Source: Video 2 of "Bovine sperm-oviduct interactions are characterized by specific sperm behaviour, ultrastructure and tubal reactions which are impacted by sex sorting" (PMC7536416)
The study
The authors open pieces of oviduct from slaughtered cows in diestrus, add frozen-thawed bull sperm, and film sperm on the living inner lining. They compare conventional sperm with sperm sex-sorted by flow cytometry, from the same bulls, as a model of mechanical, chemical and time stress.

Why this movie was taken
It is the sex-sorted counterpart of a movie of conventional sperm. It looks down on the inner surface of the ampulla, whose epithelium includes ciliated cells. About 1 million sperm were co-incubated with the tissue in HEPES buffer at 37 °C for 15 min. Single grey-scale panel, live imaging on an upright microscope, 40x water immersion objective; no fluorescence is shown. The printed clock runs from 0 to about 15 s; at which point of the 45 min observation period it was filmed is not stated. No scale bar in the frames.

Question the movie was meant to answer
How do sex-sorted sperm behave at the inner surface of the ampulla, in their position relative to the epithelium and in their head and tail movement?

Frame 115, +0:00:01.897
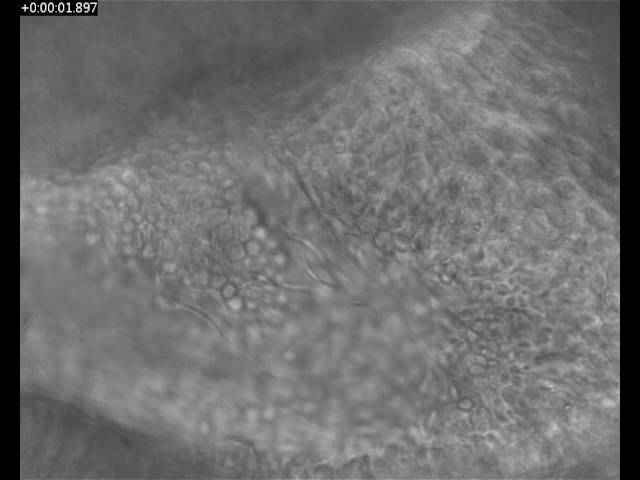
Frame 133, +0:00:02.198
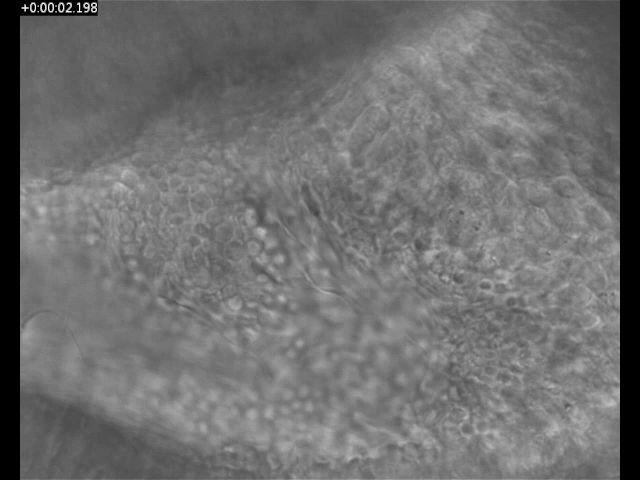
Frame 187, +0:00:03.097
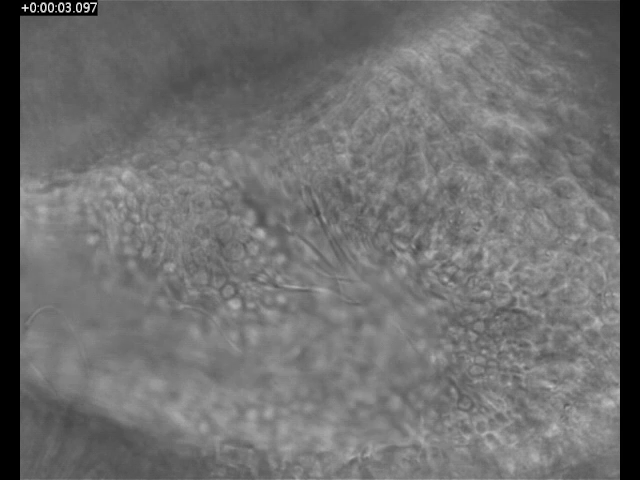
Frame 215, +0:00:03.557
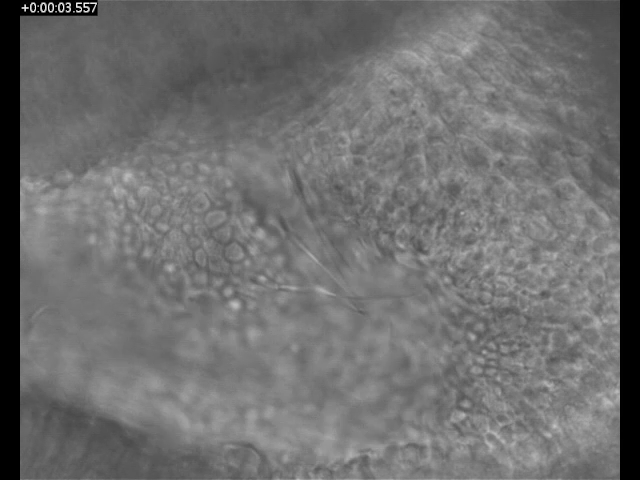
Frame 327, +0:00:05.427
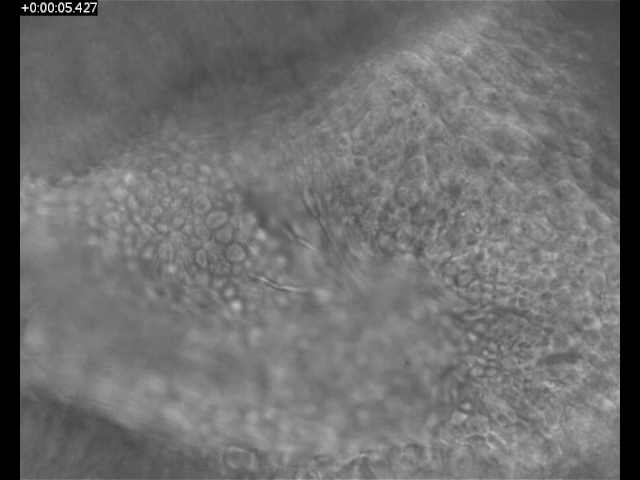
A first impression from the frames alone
A dark tapered body on the larger patch flickers in one place all movie and may be a bound sperm head or one conspicuous ciliary tuft. The close-ups show a stout dark body with tapered ends, about two cells long, from about 0.4 s (frame 26) to the last seconds. It keeps its place and roughly its direction but switches between a solid spindle, a thin curved line and a diffuse smudge (clear at frames 103, 257, 334, 437, 719, 822 and 873). It is separate from the arched band nearer the furrow, because both are visible in frames 103, 257 and 437. Its length is close to that of the edge-on head at the smaller patch. Two readings are open. A sperm could be held head-down on the open surface with its tail pointing at the viewer and out of focus. Alternatively, one cell could carry an unusually dense or obliquely viewed tuft of cilia. The first would mean sorted sperm also bind an exposed patch, where wedging in a furrow cannot explain retention.

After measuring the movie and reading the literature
Dark flickering oviduct body, perhaps a ciliary tuft
One dark, tapered body on the cow oviduct lining keeps its place while one end sweeps rhythmically for the whole movie, which fits a tuft of beating cilia somewhat better than a stuck sperm, but nothing in this unlabelled movie decides between them.

What cannot be tested comes first. Nothing here labels sperm or cilia, there is no planned focus series, and no view before sperm were added. The identity of this single body is therefore inferred.

The body itself is real. It appears in 8 of 8 frames viewed and was outlined in 450 of 450 kept frames after the tissue's drift was removed. Its left end moves between about 535 and 548 px while its right end stays within 1.5 px (sd), and its length swings between 37 and 53 px. The apparent flicker in stills is this repeated cycle, except at 2.1-3.0 s, when a focus change blurs it. The steady end may partly be a fixed dark spot.

The rhythm looks like 3.4-3.9 Hz at 30 frames per second. Uneven steps of the printed clock allow a test for folding. About 26.6 Hz fits better in 8 of 10 windows, though only 2 of 4 in the last block and with a modest share of variance; simulations were recovered in 10 of 10 windows for each rate. Trial timings had given mixed answers. Most other regions fold the same way (sperm 1 in 9 of 10, cilia just below in 7 of 10, edge cilia only 4 of 10), so a common clock error remains possible. A slow rhythm should not be claimed from these frames.

I favour a ciliary tuft, about 60%: one steady end, a bending free end, and no flagellum recognised by eye. The estimated 9-12 um suits cilia on a cell apex.

Several measurements went against this. The likely rate is above the paper's ciliary range and nearer to the sperm than to the cilia measured beside it. The length overlaps sperm heads, and known sperm change outline in a similar way. The coherent zone at the body is wider than the body, and the same map did not recover a whole tail in a known sperm, so a hidden tail is not excluded. A bound sperm stays at about 30%.

The paper does not describe the body. Fig. 1b shows this field and circles only sperm elsewhere; Fig. 6 already shows both tufts and sperm on open epithelium. Figures 2, 3, 5, 7 and 8 were not opened. Movie 1 holds one anchored beating fan, related but not a repeat. Either main reading is of a known kind, so interest is low.

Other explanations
1) Sperm bound on the open patch with its tail out of focus or pointing at the viewer: about 30%. For: dark tapered shape; length range overlaps sperm heads here (by eye 22-36 px, and one dark spindle of about 53 px at frame 433); known sperm also alternate between spindle, open and thin forms; rhythm nearer to sperm; wide coherent zone. Against: no tail recognised, whereas known sperm in this field show theirs; bending outline; steady end.
2) Debris, mucus strand or loose ciliated cell shaken by cilia: about 9%. For: dark, isolated, two rhythms overlap at this spot (about 3.4 and 9 Hz apparent). Against: repeatable cycle in one place for 15 s.
3) Focus or compression only: about 1%. Against: periodic and local; focus explains only the 2.1-3.0 s smudge.

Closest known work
PMC7536416 (source, opened): nearest. Same tissue and movie; shows ciliary tufts, sperm on open epithelium, and ciliary beat frequency. It does not mention this body. Left as new: only the description of one unlabelled body.
PMC6659645 (opened, passages): bovine ampulla; beat frequency of single ciliated cells, sperm bound to cilia, and ciliary clumping in inflamed oviducts. No such isolated body in the passages read.
PMC4538602 (opened, passages): mouse oviduct cilia 5-10 um long, beat frequency expected below 25 Hz; other species and method.

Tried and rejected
Straight reading of 3.4 Hz: not trusted, because the clock test favours folding in 8 of 10 windows; but trial times gave mixed answers and every tested region folds the same way or is weak (edge cilia 4 of 10), so a common clock error cannot be excluded.
Frequency as a discriminator: rejected.
Coherence as a tail test: rejected, since its known-sperm control did not recover a whole tail. Maximum coherence was 0.41-0.51 even in background.
"Other epithelial areas share the rhythm": not kept; those clusters (up to 136 px) are hardly larger than stray ones in the sperm map (98 px), and the tile map failed its control (background 26%, patch 26%).
Blob search used darkness only, not beat.

